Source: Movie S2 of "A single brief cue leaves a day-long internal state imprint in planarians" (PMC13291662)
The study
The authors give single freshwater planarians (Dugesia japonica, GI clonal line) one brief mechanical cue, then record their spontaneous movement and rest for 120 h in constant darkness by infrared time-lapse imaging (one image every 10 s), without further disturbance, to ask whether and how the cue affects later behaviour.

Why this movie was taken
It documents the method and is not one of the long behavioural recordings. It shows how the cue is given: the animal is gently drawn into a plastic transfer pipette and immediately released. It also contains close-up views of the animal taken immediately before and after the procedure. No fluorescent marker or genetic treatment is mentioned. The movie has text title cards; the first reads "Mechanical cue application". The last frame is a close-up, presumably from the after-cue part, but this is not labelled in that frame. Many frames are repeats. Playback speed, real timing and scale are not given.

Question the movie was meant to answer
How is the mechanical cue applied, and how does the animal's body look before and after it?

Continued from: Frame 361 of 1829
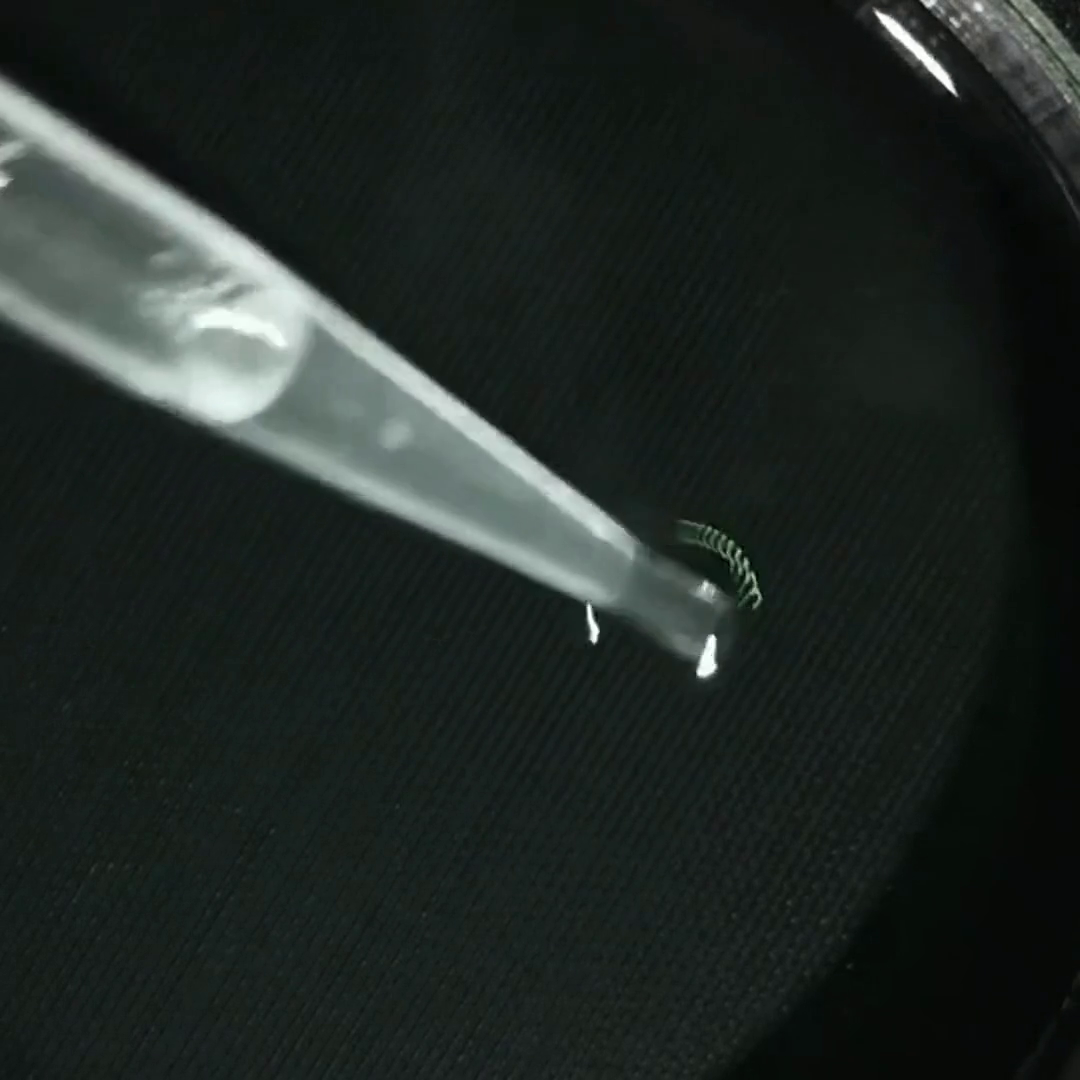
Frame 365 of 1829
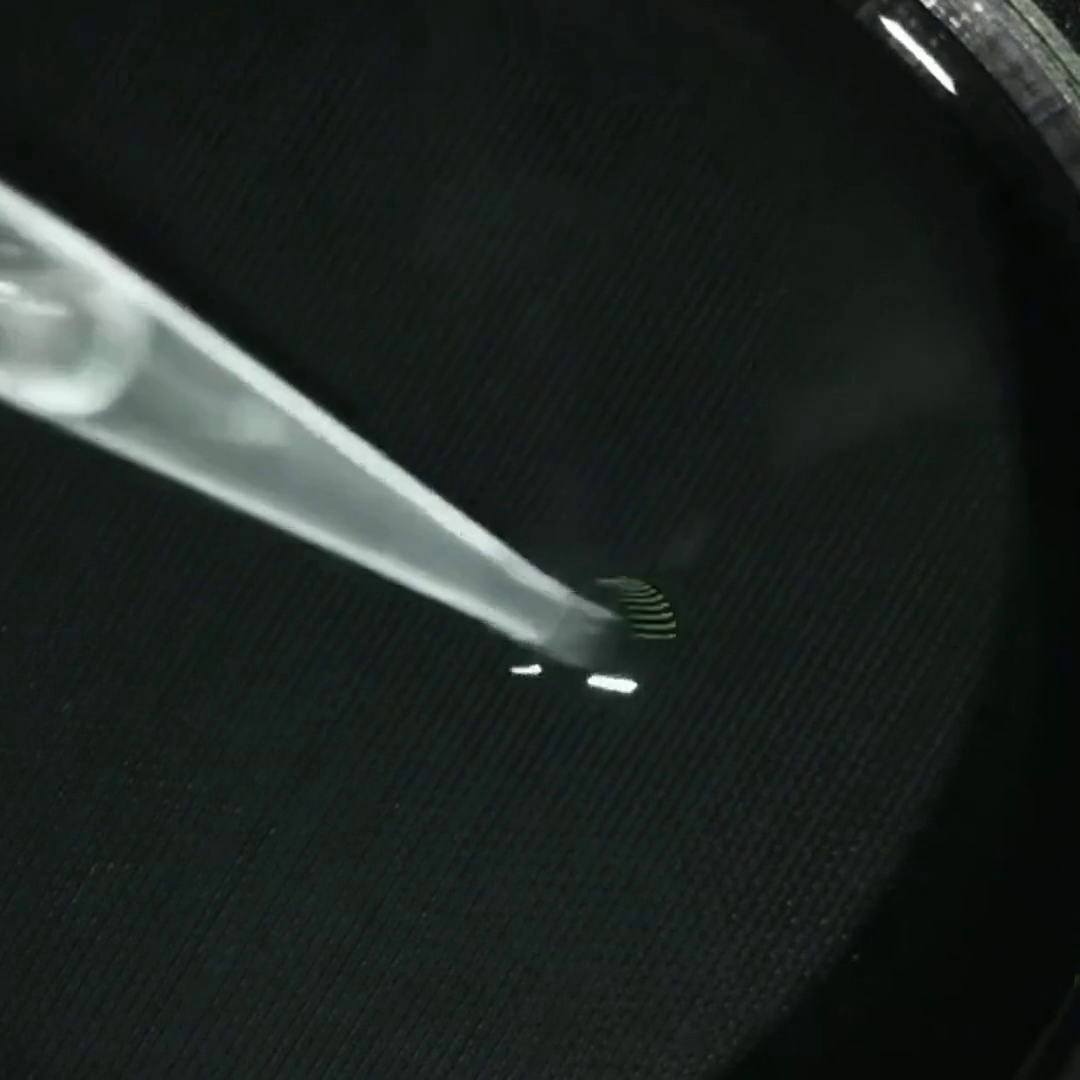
The planarian is still confined in the pipette and now appears to be carried slightly deeper by the incoming water. The pale patch, probably the worm, and the meniscus both move a little farther from the opening while the gap between them stays nearly constant. This matched shift points to passive transport with the water rather than ciliary or muscular movement. It also corrects my last note, because gentle suction probably continues while the pipette draws back.

The patch broadens from a small round spot to a wider, diffuse smear. The worm may be relaxing its longitudinal muscles or turning side-on as it tumbles, but motion blur and the curved wall could give the same appearance. The quick change weakens the case for a sustained contraction into a ball, without excluding a brief one. Flow and changing orientation probably continue to stimulate its touch-sensitive neurons. The worm has not been released.

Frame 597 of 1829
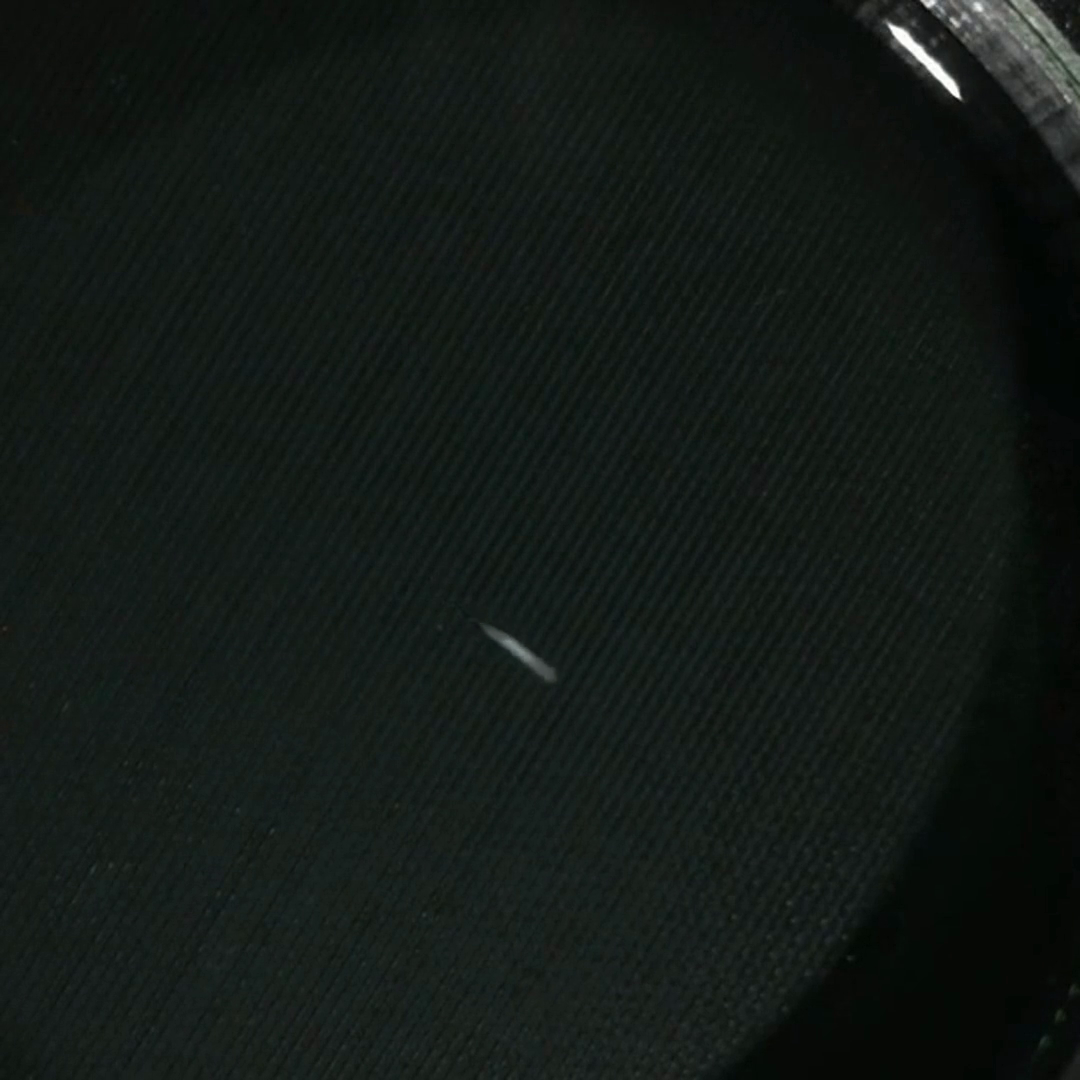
The planarian is released and goes from a whole-body contraction through righting to gliding. Water drops back toward the pipette opening and carries the pale patch out with it, so the patch was the worm. It leaves as a compact body and tumbles for some 25 frames, then settles as a short crescent about 40–55% of its later length. It stays this short at every orientation, which makes contraction in the pipette more likely than tumbling or blur alone. The longitudinal muscles were probably shortened more on one side, giving the curl.

The worm then turns itself over. The front end narrows and opens into a spread lobe, darker than the trunk behind it, and the narrow waist between them travels backward to the tail. This is probably a twist passing along the trunk, with the upright front gripping the floor by cilia and mucus while diagonal and longitudinal muscles roll over what follows.

Meanwhile the body lengthens, and the worm moves off blunt end first, reaching full length about 130 frames after release. It then glides at about 1% of a body length per frame, its pre-cue pace, so ciliary thrust rather than a muscle-driven escape gait has probably resumed. The worm is in one piece and coordinated, though small epidermal injuries cannot be resolved.

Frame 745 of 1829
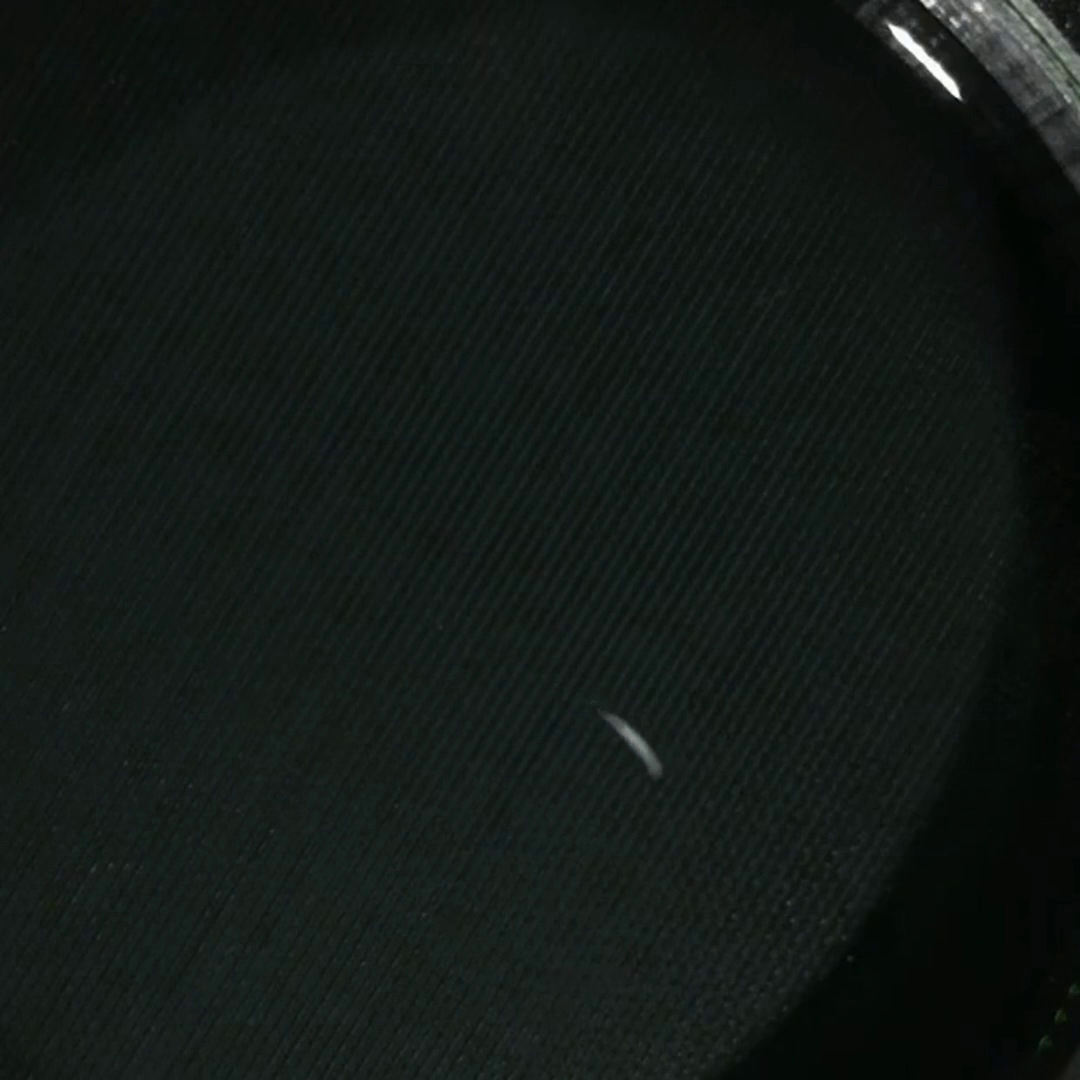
The planarian has settled back into steady gliding and now steers a smooth turn, so the immediate effect of the cue on its locomotion appears to have passed. It covers about one and a half body lengths blunt end first, at close to 1% of a body length per frame. That is within about 5% of its pre-cue pace in the same uninterrupted shot. Ciliary thrust therefore probably recovered, with neither a lasting slowdown nor a sustained escape sprint.

The body stays long and shows no shortening waves. Late in the interval the head swings to one side and the trunk follows in an arc, probably because longitudinal muscles along the inner side shorten slightly while the cilia keep pushing. This bend differs from the tight curl after release, since the worm keeps moving and its length barely changes. The dish wall is still well away, so contact did not cause the turn. It could be spontaneous, since this species swings its head from side to side even without a stimulus (PMC4635015), or a response to light, or a residue of the cue.

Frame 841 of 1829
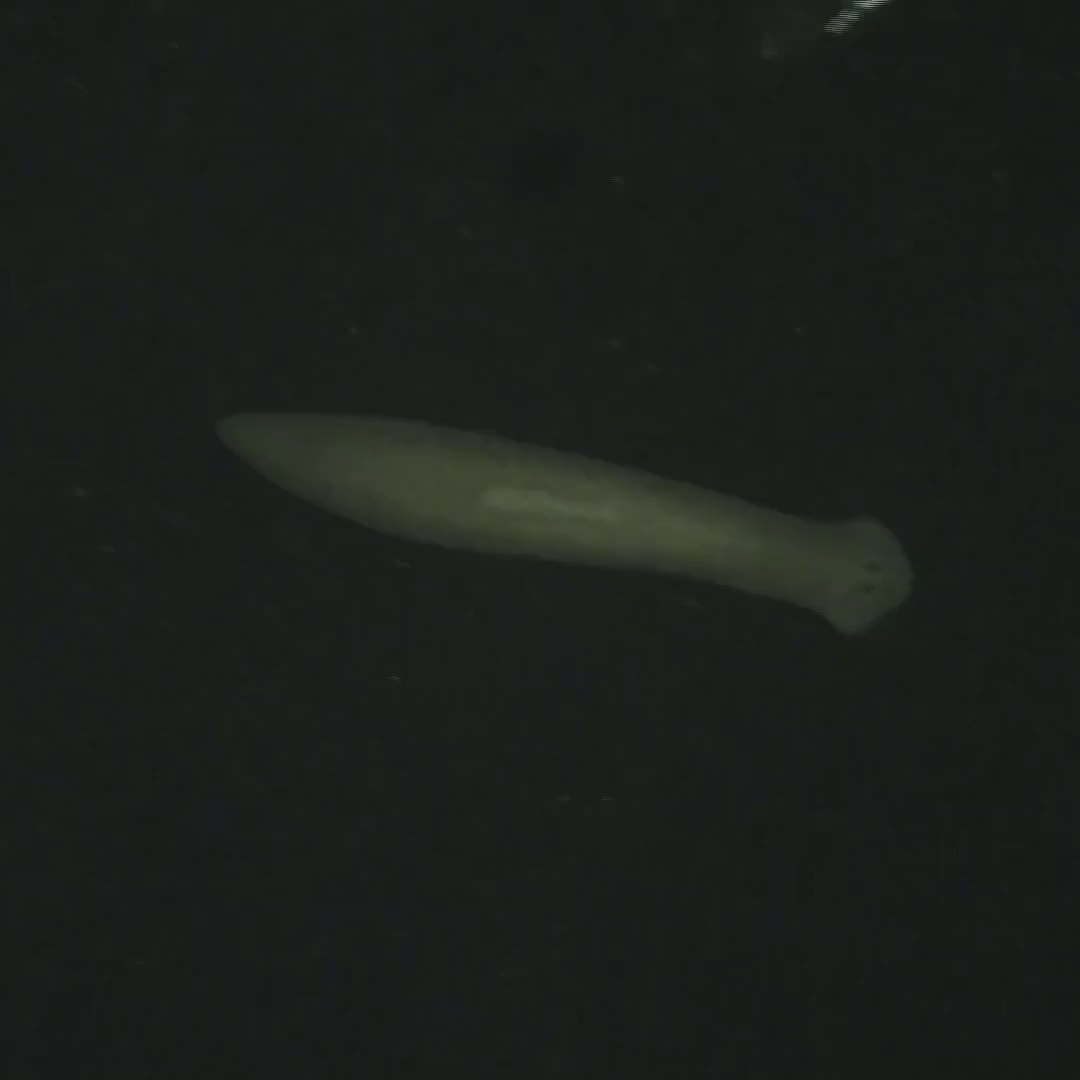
The planarian is now seen in its undisturbed state: the title "Close-up image before perturbation" means the movie has stepped back to before a cue, so this is a baseline and not further recovery. Whether it is the worm seen earlier is not stated.

The body wall is relaxed and extended, about six times longer than wide, with smooth, continuous margins and no visible wound or fission constriction. The broad head carries two dark eyespots, where pigment cups shade the photoreceptor neurons, and flares at its sides into auricles, which in other work sense chemicals and water flow. Opposite it lies the tapered tail, which supports reading the blunt leading end as the head in the earlier clip.

The pale elongated structure in mid-trunk is probably the muscular pharynx, retracted in its pouch, so the worm is not feeding. Pharynx position, head shape and margins are now the references for any gross damage after the cue. A single view cannot show whether it is gliding or resting.

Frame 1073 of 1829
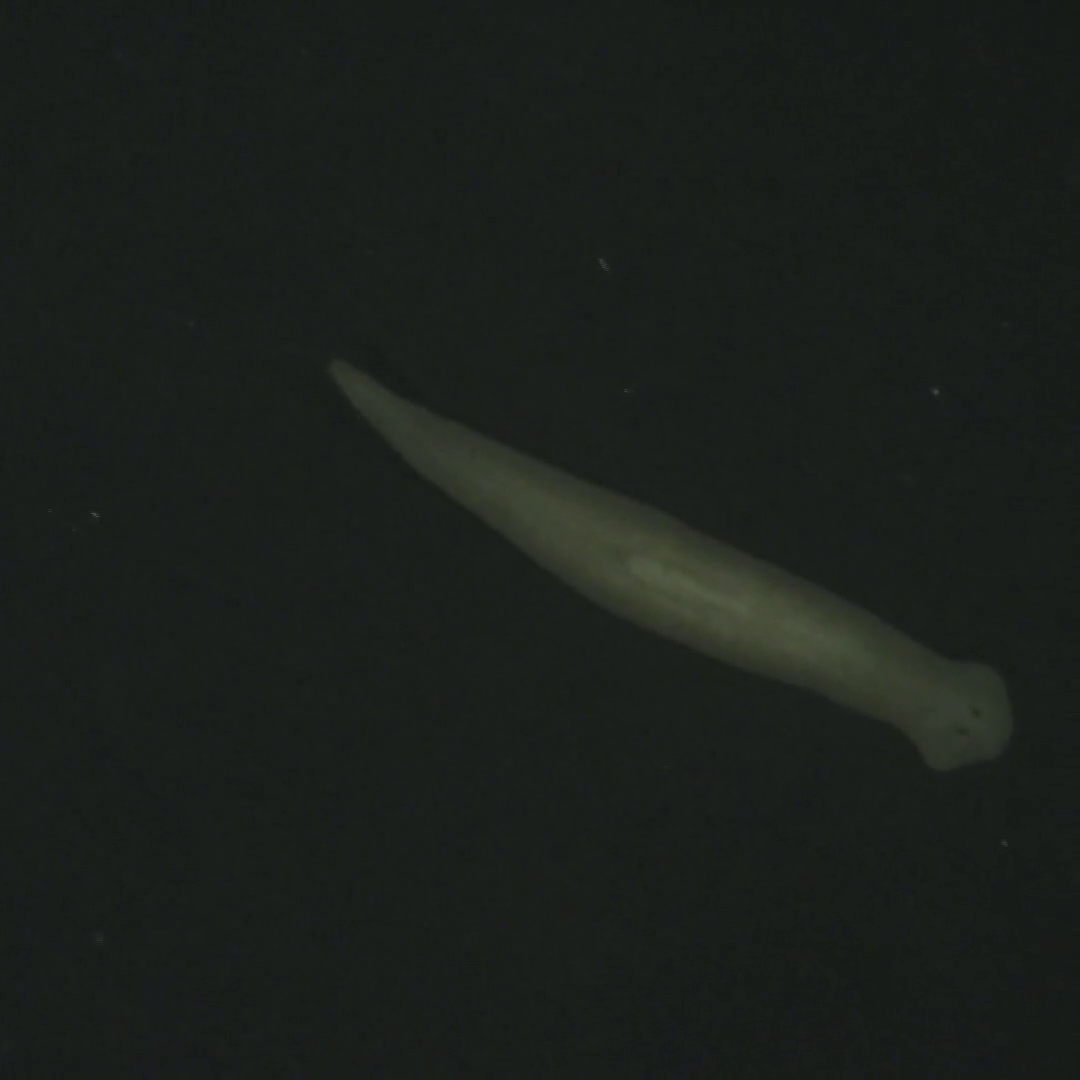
The planarian is awake before the cue, and it interrupts its glide to raise its head and search. It first glides forward past specks on the dish and swings its head to one side. Then the head and front trunk lift off the floor as far back as the pharynx region: two shadows, each shaped like the front trunk, separate from it and meet the body only at mid-trunk.

While the front is raised, the head makes no headway at first and the tail slows to about a quarter of its earlier pace. The rear therefore probably grips the floor with mucus and ventral cilia while body-wall muscles hold the front up. The front trunk slims, reaches out along a new heading and comes down as the shadows close in. The worm is by then about 15% longer than before the lift, probably because circular muscles squeeze the front. The rear then glides up from behind and the body eases back to its earlier length. One stretch and catch-up of this kind is not a repeated escape gait. A raised head probably lets the auricles and eyespots sample water and light, though nothing here reports sensing.

The eyespots, auricles, retracted pharynx and margins stay intact. Width, length and tail shape vary normally, so similar differences after the cue would not by themselves mean injury.

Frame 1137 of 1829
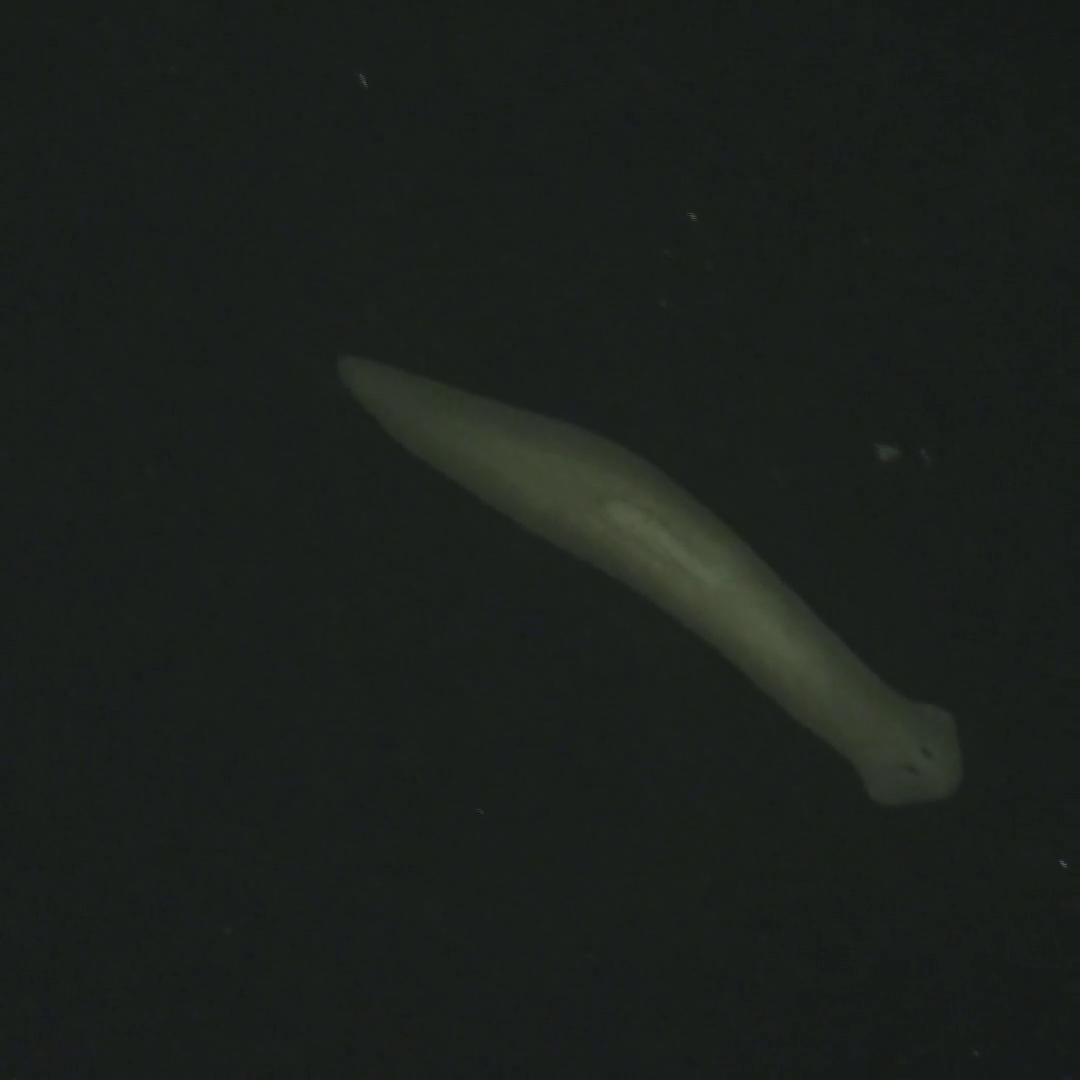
The planarian makes another shallow turn before the cue while continuing to glide. It advances about two-fifths of a body length past specks on the dish. The head and neck bend first, then the curve moves back through the pharynx region and ends just behind it, while the tail still points along the old heading.

Measured against the specks, the curve stays near the place where the head turned, so the trunk is following the head's track. Longitudinal muscles on the inner side probably relay the bend backward, segment by segment. Cilia pushing each region along its own axis could also let the trunk follow with little active bending, and the view cannot separate these.

The front trunk slims slightly while the tail broadens, with no repeated shortening, which further weakens the case for an escape gait. The retracted pharynx bends with the trunk, and the eyespots, auricles and margins remain intact. Spontaneous turning is thus part of the baseline, so the turn seen after release need not have been caused by the cue.

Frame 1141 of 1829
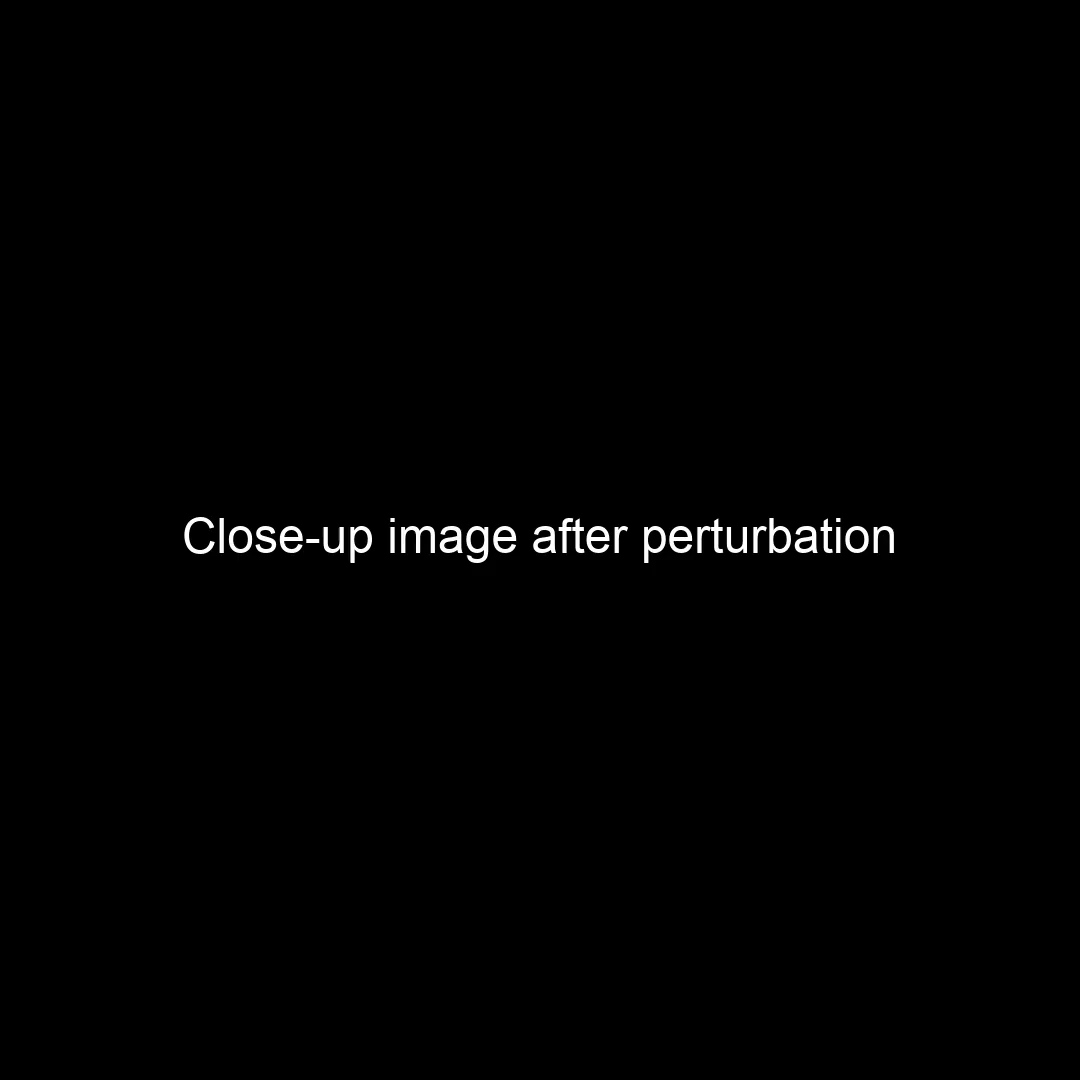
The planarian cannot be assessed here, because the title "Close-up image after perturbation" replaces it and the movie jumps from baseline to after the cue. The cue itself falls in the cut, so nothing about the worm's response can be read from this interval, and neither the delay since release nor the identity of the animal is stated.

The delay matters because the worm released earlier was strongly contracted, then relaxed and returned to gliding. A relaxed body in the coming view could therefore mean recovery rather than no reflex. A short or curled body with folded auricles would suggest that muscle tone is still raised. Real damage should look different: a break in the margin, lost tissue, a local pinch where muscle closes a wound, as in other injured planarians, or a pharynx pushed out of its pouch. Small epidermal tears could still go unseen.

